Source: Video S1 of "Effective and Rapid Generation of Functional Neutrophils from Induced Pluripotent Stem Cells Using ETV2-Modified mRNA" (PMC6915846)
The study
The authors transfect human induced pluripotent stem cells with modified mRNA for the transcription factor ETV2, grow myeloid progenitors from them, differentiate these into neutrophils with G-CSF and the retinoic acid agonist Am580, and test what the resulting cells can do.

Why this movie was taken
It is the vehicle control (no chemoattractant) of a chemotaxis assay; companion movies use fMLP or IL-8. Cells loaded with the dye calcein AM sit in a fibrinogen-coated microfluidic device, imaged with a 10x objective every 30 s. Left panel: transmitted light. Right panel: same field, apparently the calcein fluorescence (cells white), with yellow lines from automated cell tracking; the small orange-red marks on cells are not explained. Printed clock runs 01:00 to 44:30 (min:s). Scale bar 100 µm. The paper does not identify the line along the bottom or say on which side the vehicle was loaded.

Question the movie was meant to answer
Without added chemoattractant, do these cells move, and if so how far and in which directions?

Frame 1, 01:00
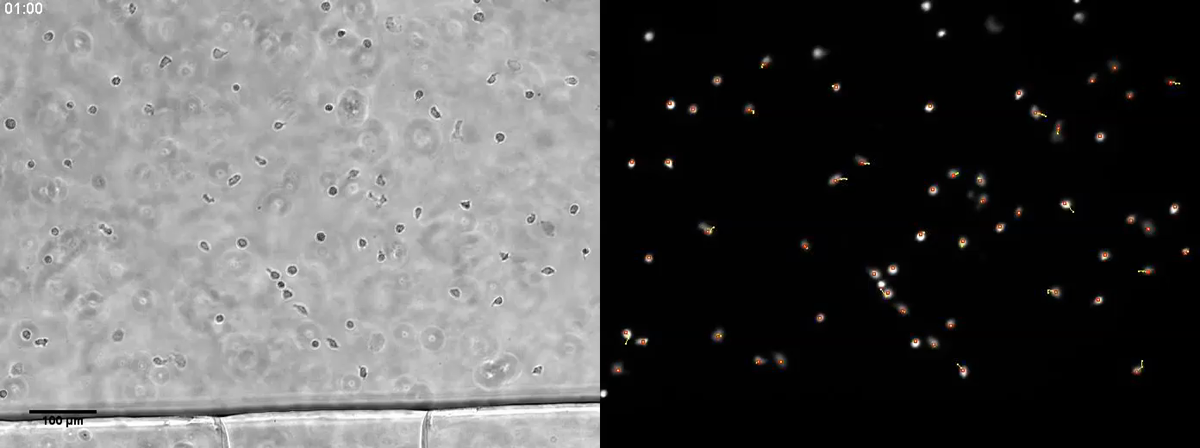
These are human neutrophils made from iPSCs, crawling or resting on fibrinogen, a ligand that neutrophils generally bind through β2 integrins such as Mac-1. Calcein marks them as living, since esterases inside the cell release the dye and an intact membrane holds it in. In blood neutrophils, Rac-driven actin assembly pushes out a leading edge while RhoA and myosin II contract the rear. fMLP or IL-8 receptors, signalling through Gi, normally align that polarity with a gradient, and often also raise speed, which is chemokinesis (PMC9630654). Here no attractant is added, so the movie probes what the motility machinery does without that cue: whether cells polarize and crawl spontaneously, and whether their paths share a direction.

At one minute the population is already mixed. Many cells are compact and round with almost no track, while others are elongated or irregular, as expected of polarized, adherent cells. Several of these have short tracks, the longest roughly 10–20 µm, so at least some cells are motile from the start, probably because adhesion to fibrinogen or handling has primed them. The tracks lie along different axes and trail from different sides of the cells, with no common heading evident yet. A minute is too short to separate persistent migration from shuffling in place, or to rule out a weak bias.

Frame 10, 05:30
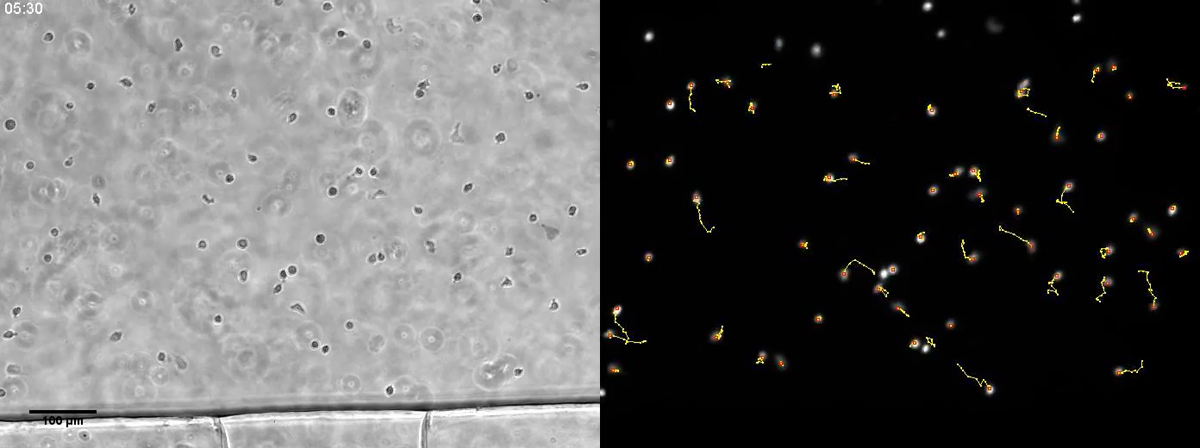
Without attractant, a subset of these neutrophils crawls actively, while others stay nearly in place. Several motile cells have ended up about 50–60 µm from where they began, roughly 10 µm/min. More than half of the tracked cells, including round, compact ones, gained less than 10 µm, so motility is uneven across the population.

The movers head up, down, left and right on the field, sometimes from neighbouring positions, which fits spontaneous, undirected migration better than a shared gradient. Persistence is also limited: the cell nearest the bottom line runs early, then zigzags with little gain after about 02:30. One cell leaves the central cluster, travels outward, then bends sharply, and others loop back. Probably their Rac-driven fronts form spontaneously and then weaken or re-form elsewhere, with no external cue to stabilize them. Some tracks stop although the cells move on, notably where cells meet, so the lines understate some movement.

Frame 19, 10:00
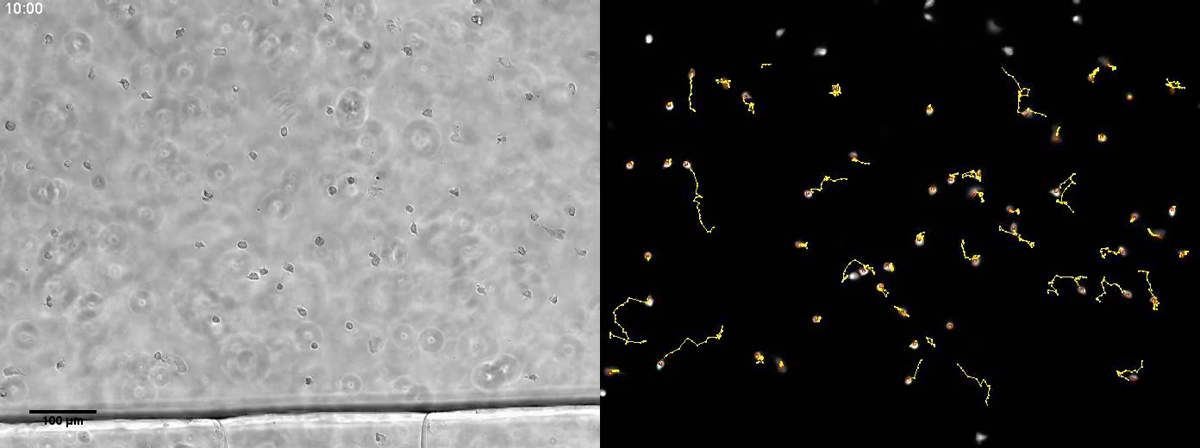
The motile neutrophils keep crawling without a shared heading, and their paths are now long enough to show runs broken by pauses, turns and reversals. The fastest cell, at lower left, travels about 100 µm down-left in 4.5 min, roughly 20 µm/min. The long-tracked cell above it pauses until about 07:00, then resumes upward. Two cells touching at upper right separate in opposite directions, and another, to the right of centre, turns back along its own path. This fits Rac-driven fronts that persist for minutes, then probably collapse and re-form, sometimes near the old rear.

The cell near the bottom line crosses it, so the line is not an absolute barrier; one crossing does not establish a bias. Tracks also end near the top and bottom of the field while cells continue. Many compact cells remain nearly in place. The sharper cell outlines from 08:30 appear field-wide, suggesting refocusing rather than synchronized polarization.

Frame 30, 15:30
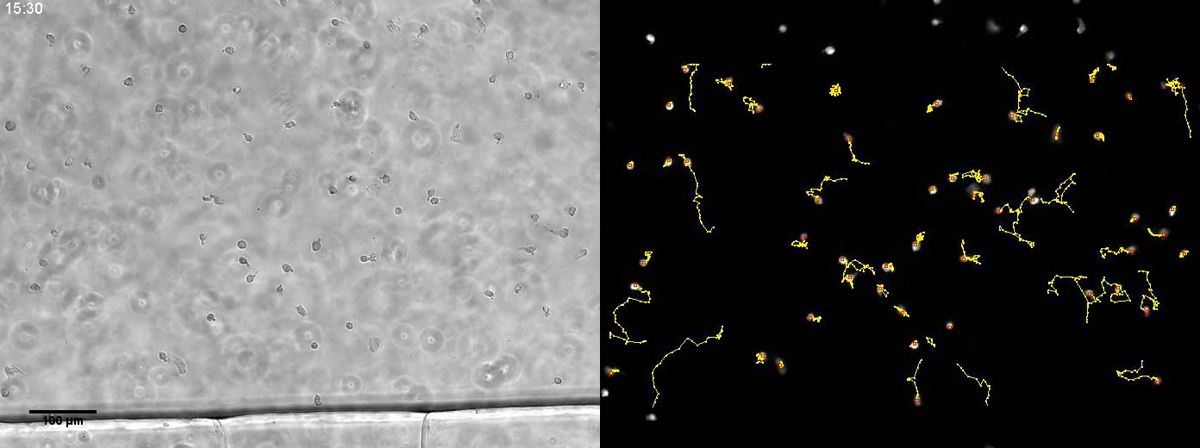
Motile neutrophils keep turning without a shared heading, so distance crawled and distance gained diverge. At lower right, one cell runs about 45 µm downward by 12:00, then reverses and regains most of it by 15:30; its neighbour doubles back into the loop it has drawn. Such reversals suggest that a Rac-driven front collapsed and another formed at or near the old rear, though polarity itself is not labelled.

A cell entering at the right edge runs upward at about 20 µm/min, a pace matching the fastest earlier crawler. That crawler, at lower left, slows, reaches the bottom line and gains little after 14:30, while the cell that had crossed it leaves the field. This downward traffic is offset by upward runs elsewhere.

Right of centre, two cells approach from opposite sides and touch by 15:30. Neutrophils can attract one another with LTB4, but one meeting is equally explained by chance. Many compact cells still stay nearly in place.

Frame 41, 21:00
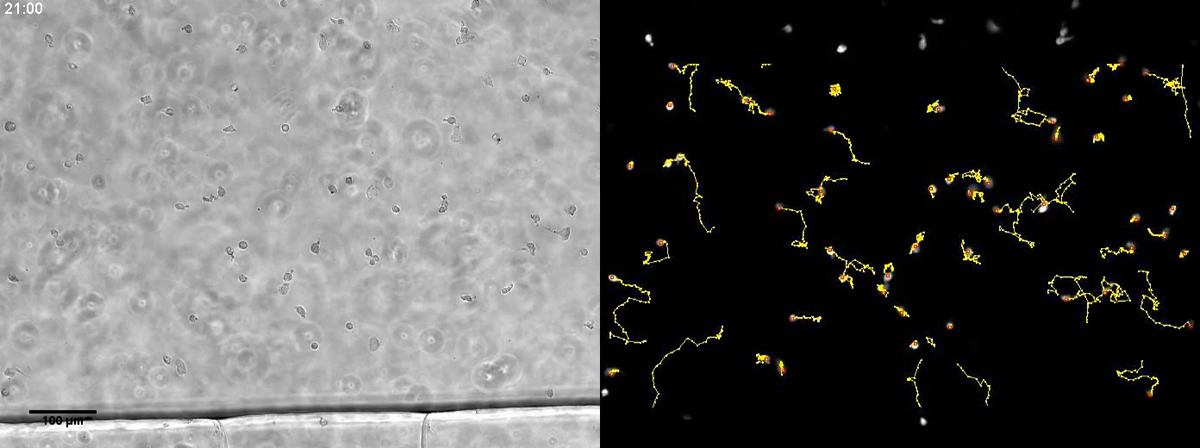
Neutrophils switch between resting and crawling without attractant, so the motile fraction is not a fixed subset. A cell left of centre, confined until 15:30, runs upward until about 19:00 and then turns left, gaining roughly 60 µm. Another near the left edge sets off rightward, turns upward by 18:00 and then stalls. Such starts probably reflect spontaneous Rac-driven polarization crossing a threshold, although delayed adhesion or a local signal could also trigger them.

Headings remain mixed: one cell runs about 65 µm to the right edge, another runs rightward beside its earlier path, and others move left. At the bottom line, one cell reaches and appears to cross it, while the former fastest crawler seems to move about 50 µm along it, possibly guided by an edge.

The pair right of centre stays in contact, changing relative position. Neighbours do not converge on it, which gives no support for LTB4-driven swarming; adhesion or chance may suffice.

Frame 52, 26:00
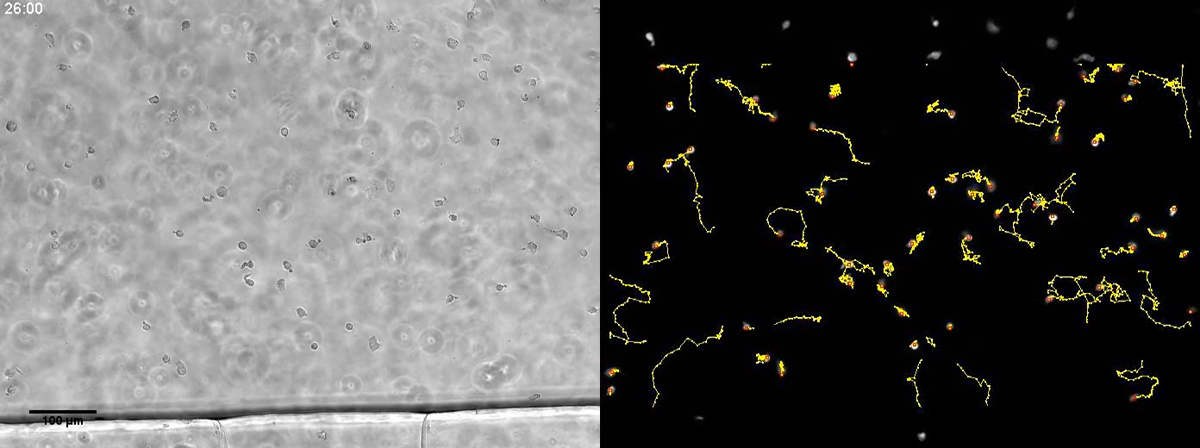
Most neutrophils now only shuffle or move slowly, and the runs that do occur still lack a shared heading. The cell left of centre that had run upward and then left now curves downward and back rightward, drawing a U-shaped path at roughly 10 µm/min. Unlike the abrupt reversals seen earlier, this smooth arc suggests that its Rac-driven front persisted and was steered gradually. Shorter moves elsewhere go up, left and right, typically by only 20–30 µm.

The pair right of centre separates between about 24:00 and 26:00, leaving the brighter cell below its partner. Their contact was therefore transient, and still without neighbours gathering, further weakening an LTB4-driven swarm there.

At lower left, one cell moved leftward until 23:00, covering about 14 µm in the last half-minute, then appears over 30 µm farther on at 23:30, where it nearly stops and its old track no longer follows. That step is too fast for the crawling seen here. No other tracked cell jumps at that moment, and its rounded body has swung about its trailing stub, so brief detachment and drift is the likelier cause.

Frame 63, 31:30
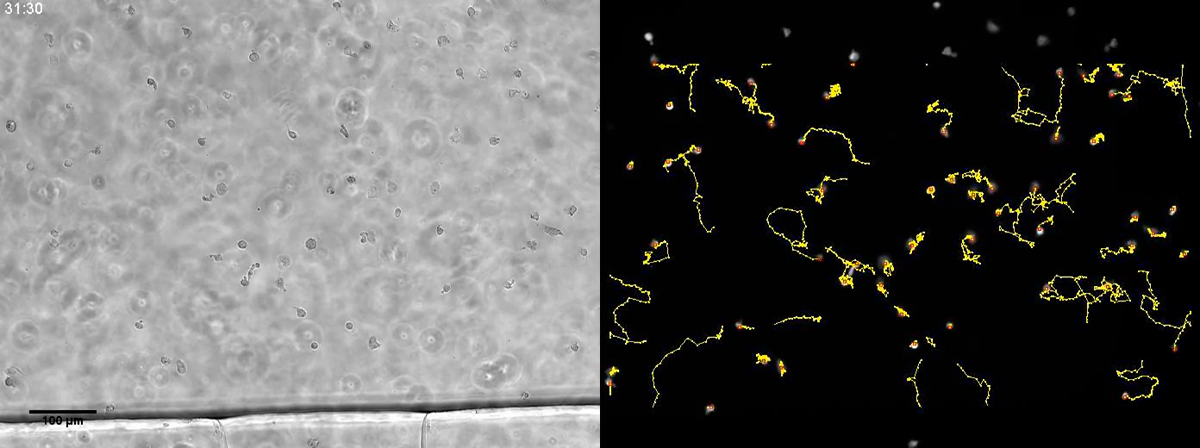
The neutrophils still crawl without a shared heading, and several now keep one direction for minutes rather than zigzagging. The U-turning cell left of centre runs about 70 µm rightward and down, past its own earlier path, closing a loop at the edge of the central cluster. Its roughly 12 µm/min pace shows that its front stayed active while turning, so it crawled far for little net gain. At upper right, one cell climbs nearly straight for about 45 µm, while a cell that comes in at the right edge runs the opposite way, about 60 µm downward. Others move downward or leftward by 20–40 µm, while many barely move.

The former pair right of centre keeps parting: the upper cell creeps upward, and the brighter one, nearly stationary until about 29:00, then runs down-left. This fits independent repolarization and gives no sign of lasting LTB4 attraction between them. In the central cluster, by contrast, two neighbouring cells become joined by a long thin process from about 28:30, probably a tail or protrusion held by adhesion.

Beyond the bottom line, one cell moves back up to it, so traffic there is not purely downward, which further weakens the case for a pull from that side.

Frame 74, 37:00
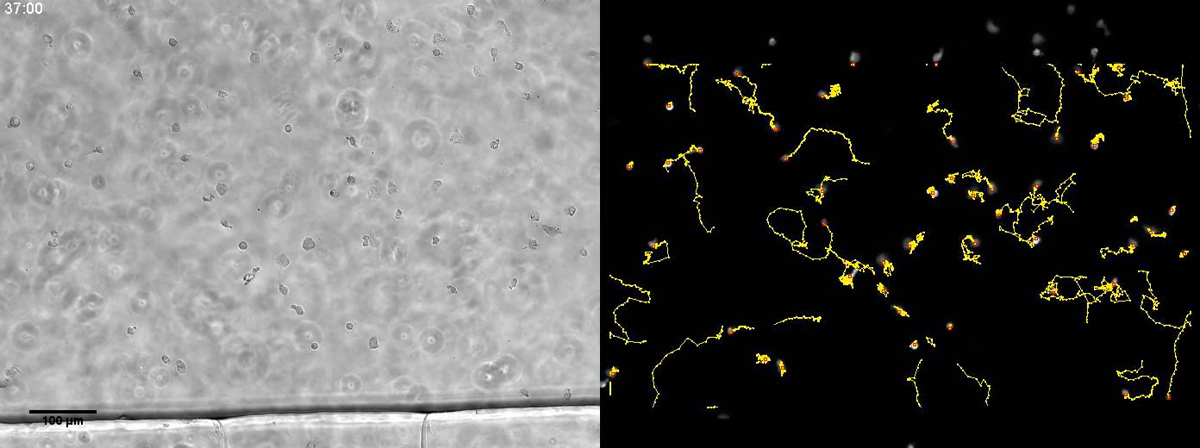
Without attractant, the neutrophils still crawl in opposing directions at similar speeds, as expected of independent, undirected migration. At lower right, the cell that came in from the edge runs a further 75 µm or so down toward the bottom line, roughly 13 µm/min. Meanwhile at upper right, another first edges left and then climbs at a similar pace. That cell and the earlier straight climber both leave the tracked area and remain visible beyond it, so their lines understate the upward movement. The straight climber ends against a broad, spread cell, which may simply lie in its way.

The looping cell left of centre bends upward for about 50 µm, so it has now turned up, left, down, right and up again, always in the same rotational sense. Its front has probably stayed active while being reoriented gradually; one cell cannot establish a handedness bias.

Other runs fade: the brighter cell of the former pair creeps about 20 µm down-left, then stalls by about 34:30. The cell that had reached the bottom line slips back beyond it, and many others barely move.

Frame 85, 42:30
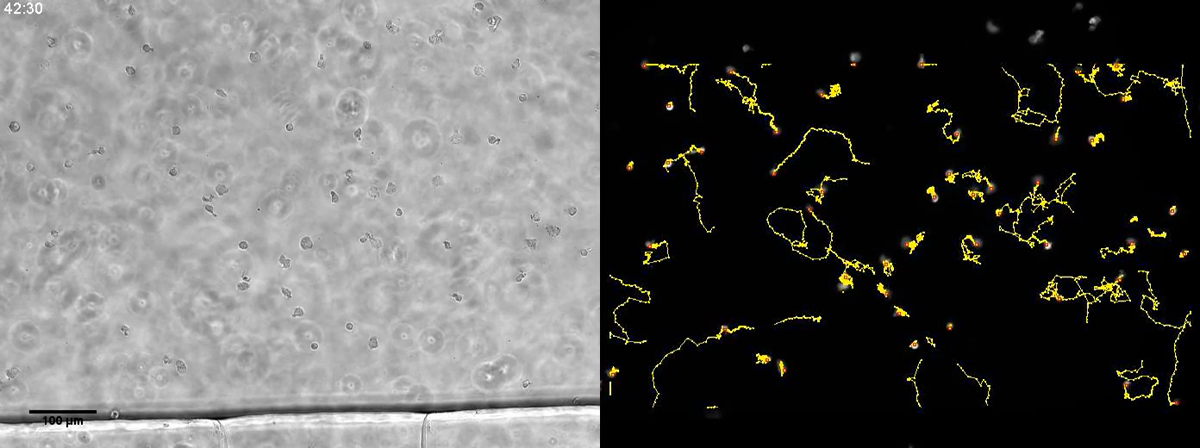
Motile neutrophils have mostly slowed to creeping, and still without a shared heading. The looping cell left of centre advances only about 25–30 µm up-left, roughly 5 µm/min against the 12 µm/min of its earlier run, yet keeps turning in the same rotational sense. Its neighbour above creeps a similar distance down-left. The lower-right runner nearly stalls by the bottom line, while the cell beside it edges upward and almost closes its loop. Average speed among tracked cells has declined from about 4 µm/min in the first minutes to about 1.5, so this is a gradual loss of activity rather than a sudden pause. Stronger adhesion, fading of initial priming, fatigue or light damage could each cause it.

In the central cluster, the two cells joined by a long process draw it in, overlap near 39:00 and lie side by side as two compact bodies by 40:30, still touching. Beyond the tracked area at upper right, the straight climber overlaps the spread cell by 41:00 and passes to its far side, and the second climber reaches an elongated cell and stays with it. Two such meetings could be chance, contact adhesion or a short-range attractant such as LTB4.

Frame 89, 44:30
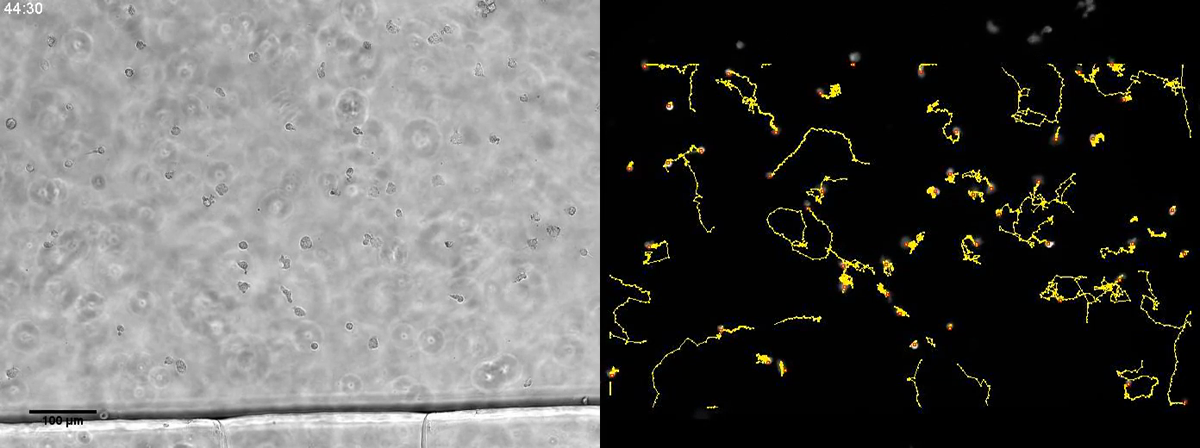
The neutrophils end the record in a slow phase: their polarity machinery probably stays engaged, but little displacement follows. The looping cell left of centre gains only about 5–10 µm upward, and its neighbour still creeps down-left at 3–4 µm/min. One cell at the top edge edges roughly 10 µm downward, while the lower-right runner shifts slightly rightward beside the bottom line.

There are two exceptions. In the central cluster, the upper of the two touching cells polarizes and leaves with a stub trailing toward its neighbour, ending about 30 µm away. They were already separate cells before they joined, so this is parting after contact, not division. At upper right, the second climber and the cell it had met move up together to a third cell at the top edge, forming a clump of at least three by 44:00. An LTB4 relay could draw cells together like this, but so could chance contact and adhesion; no attractant signal is imaged.

Over the whole movie, the cells move without added attractant, unevenly, intermittently and ever more slowly. The longest run covers about 140 µm, but longer moves split almost evenly among up, down, left and right, as expected of spontaneous, undirected migration.

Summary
Neutrophils crawl by extending an actin-rich front while gripping the surface, here fibrinogen, and pulling in the rear. Attractant receptors normally orient that front; with only vehicle, these iPSC-derived cells show what the machinery does alone. By 01:00 some are already elongated and moving while others are compact. By 05:30 movers have gained 50–60 µm in different directions, and by 10:00 the fastest has run about 100 µm at roughly 20 µm/min. Around 12:00–15:30 cells reverse and double back. Between 15:30 and 21:00 previously resting cells set off, so the motile state is switchable. Overall activity declines through the movie, average speed falling from about 4 to 1.5 µm/min, although single cells still run at 12–13 µm/min until about 37:00; by 42:30–44:30 most only creep. Many cells barely move yet retain calcein, so they are alive. Late on, a few cells at upper right meet and clump. Probably fronts form, turn and collapse spontaneously, but polarity molecules are not labelled.

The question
Yes, some cells move without added attractant, but unevenly. In each interval of about five minutes, more than half gain less than 10 µm; movers typically gain tens of micrometres, and the longest run, at lower right from about 26:00 to 38:00, covers about 140 µm. Headings are mixed: five-minute moves longer than 15 µm divide into 21 up, 18 down, 25 left and 20 right, no detectable bias, and turns and loops cancel progress. This is spontaneous, undirected migration; chemokinesis in the strict sense is a speed increase induced by a stimulus (PMC9630654). A companion movie of the same assay, presumably with attractant, does show a clear common heading and no comparable slowing. Tracks stop at a border inside the field and sometimes break, so distances are lower limits for some cells.

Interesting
First, one cell left of centre keeps turning in the same rotational sense from about 15:30 to 44:30, crawling roughly 250–300 µm but ending only about 50 µm from its start. A stable front with a steering bias could explain this, or chance. Low confidence; measure signed turning angles across many cells, with centrosome and actin reporters.

Second, cells switch between rest and running (15:30–21:00) while the population slows. Switching suggests an excitable polarity threshold rather than fixed motile and immotile classes, although differing maturity may explain those that never move; the decline suggests that early priming fades or adhesion strengthens. Switching and slowing are well supported, their causes are not; image a Rac or PI3K reporter, then stain the same cells for CD11b and maturation markers.

Third, contact has different outcomes. Two cells right of centre touch at about 15:30 and part by 26:00 without recruiting neighbours, and two in the central cluster, joined by a long process from 28:30, part by 44:30. At upper right, however, a travelling cell meets another by 41:00 and both join a third by 44:00. In zebrafish wounds, LTB4 synthesis is triggered mainly where neutrophils cluster at dead tissue (PMC7372224), and no such target is evident here, so chance and adhesion may suffice. Low confidence from so few meetings; compare encounter rates with and without an LTB4-receptor blocker.

